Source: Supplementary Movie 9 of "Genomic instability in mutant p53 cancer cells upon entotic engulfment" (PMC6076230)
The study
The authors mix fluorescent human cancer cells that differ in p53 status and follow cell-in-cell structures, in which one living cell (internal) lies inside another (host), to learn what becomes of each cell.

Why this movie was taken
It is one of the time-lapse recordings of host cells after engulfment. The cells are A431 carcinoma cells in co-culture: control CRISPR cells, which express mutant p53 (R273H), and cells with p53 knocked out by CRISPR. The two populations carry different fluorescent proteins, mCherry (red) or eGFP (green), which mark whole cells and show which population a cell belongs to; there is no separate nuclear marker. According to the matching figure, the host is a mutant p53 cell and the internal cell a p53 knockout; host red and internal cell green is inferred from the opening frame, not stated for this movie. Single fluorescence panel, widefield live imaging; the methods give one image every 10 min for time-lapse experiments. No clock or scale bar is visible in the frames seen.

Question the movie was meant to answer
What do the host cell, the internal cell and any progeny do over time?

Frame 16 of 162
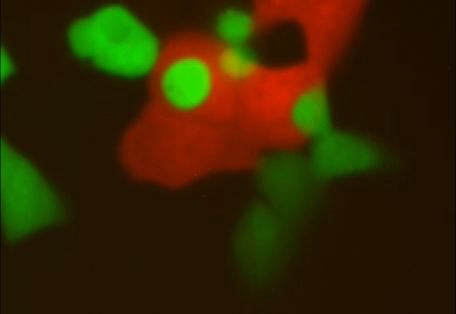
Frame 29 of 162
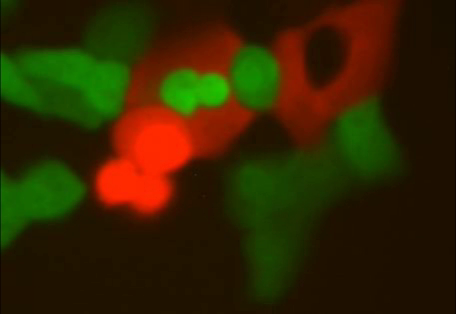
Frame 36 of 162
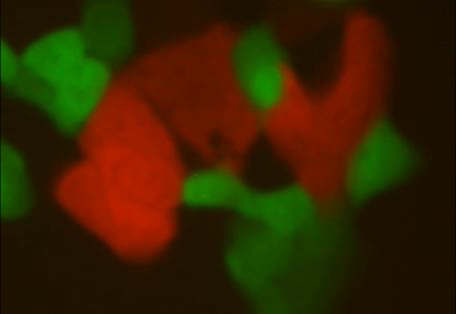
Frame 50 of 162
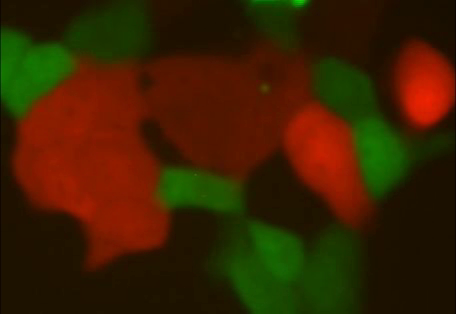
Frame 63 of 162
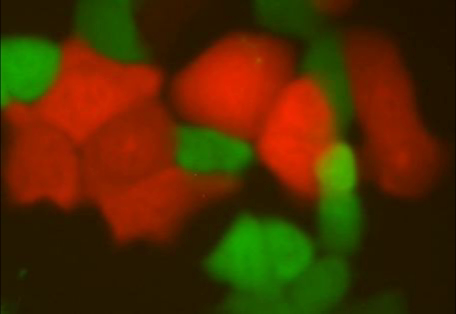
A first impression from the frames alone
Failed division around the cargo is followed, one cycle later, by three-way division of the released host. Seen: the host rounds and its cargo is moulded into a band; a notch cuts in from one side and reopens, leaving one cell. After cargo release the host rounds again at frame 64 and becomes three mCherry lobes around a dark centre at frame 70, which spread as three territories. Established: cargo can block cytokinesis, and tetraploid cells with extra centrosomes can divide multipolarly. Inference: the defect outlasts the cargo, so a brief enclosure may destabilise a lineage. One lobe overlaps a knockout cell and another mutant-p53 cell touches the group, so the count of three is not certain.

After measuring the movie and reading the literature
Blocked division, then a three-way split
In one filmed cancer cell, a living cell lodged inside it stopped it dividing, and after that cell had left it split into three at its next division, as the authors themselves report for this movie.

What could not be tested comes first. This movie has no DNA, spindle or centrosome marker and no tracked sibling, so cause and mechanism are untested in it. The sequence is one host, and none of the five other movies opened repeats it whole. My automatic tracker merged the host with neighbours, so its identity between mitoses rests on the eye in nearly every frame.

What is seen is clear. A mutant p53 host rounds at frame 8 with a knockout cell inside. The cargo is squeezed from 37x33 px to a 55x22 px band and springs back, while a one-sided notch is present at frame 10 and gone by frame 11. One host remains. Its cargo divides inside it, and both daughters leave at frames 30-32. At frame 64 the host rounds again, larger than most rounded red cells, and at frame 70 becomes three lobes round a dark centre, followed by three territories.

I tested the count of three. Ordinary divisions give two peaks in 7 of 7 cases, while this host gives one peak at frames 64-69 and three at frame 70 across four thresholds. The measure breaks down at saturation and is unstable at frame 71. A neighbour beside an ordinary division also makes three bodies at frame 29, so the first reader's caution was fair. The published phase-contrast panels nevertheless show three lobes.

The likely explanation is that a blocked cleavage left a multinucleate host that then divided three ways. The paper gives 32% tripolar mitoses in mutant p53 hosts after a disrupted division, 5% in knockout hosts and 1% in non-engulfing mutant cells, and tubulin staining in other cells. Other movies partly agree: Movies 7 and 8 show failed divisions, and Movie 3, with cargo out before mitosis, divides in two. Movie 6 cuts the other way: a host becomes three-lobed and dies with no earlier failure on film, although its history before filming is unknown.

None of this is new. The Movie 9 legend, Results, Fig. 3f and Supp. Fig. 2b describe this very cell, its release and its surviving daughters. Chrysotile-fibre obstruction gives a similar two-step route. All that is left open is whether hosts that released their cargo differ from those still carrying it; Fig. 7 draws the cargo still inside. The idea that a brief enclosure destabilises a lineage goes beyond one cell, so I call the interpretation partly supported.

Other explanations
1) One lobe is a neighbour: about 5-7%. For: a false three occurs at f29 and red neighbours touch the group. Against: one rounded body at f64-69, three peaks at four thresholds, three phase-contrast lobes.
2) Host divided at f10-11 and a daughter left or fused later: about 4%. Against: red ring at f11, one host at f13-14; authors draw one multinucleate cell.
3) Spontaneous multipolar mitosis unrelated to the failure: about 15%. For: 1% background, n=1, Movie 6 with no failure on film. Against: 32% rate.
4) p53 status itself impairs centrosome clustering: possible contributor, untested here. For: a check. Against as sole cause: p53 KO hosts show only 5%.
5) Saturation or spliced frames: saturation spoils the count at 252 but not at 215-245; no repeated frames.

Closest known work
Nearest: PMC6076230 (source, opened), same cell, same sequence, with rates. Nothing in the observation is left as new; only the comparison of released with occupied hosts is missing there.
PMC4891019 (opened): cytokinesis regression around chrysotile fibres gives multinucleate cells that divide multipolarly into 2-4; obstruction is a fibre, not a live cell.
PMC3208627 (opened): p53 defects raise multipolar mitosis in tetraploids; no cell-in-cell.
PMC9816111 (abstract only): entosis-like cell-in-cell with cytokinesis defects.
PMC6721694 (abstract only): heat-made polyploids divide multipolarly.

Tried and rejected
Automatic host tracking f33-63: failed, merged neighbours. Intensity and volume conservation: not usable, red saturates. Lobe count at threshold 252: unreliable. Lobe count in Movie 8: not resolved. Daughters' later divisions near f124-138: visible but too crowded for me to assign. Timing in hours: figure clock and frames disagree. The 2011 entosis and aneuploidy paper was not returned by search and is not used.

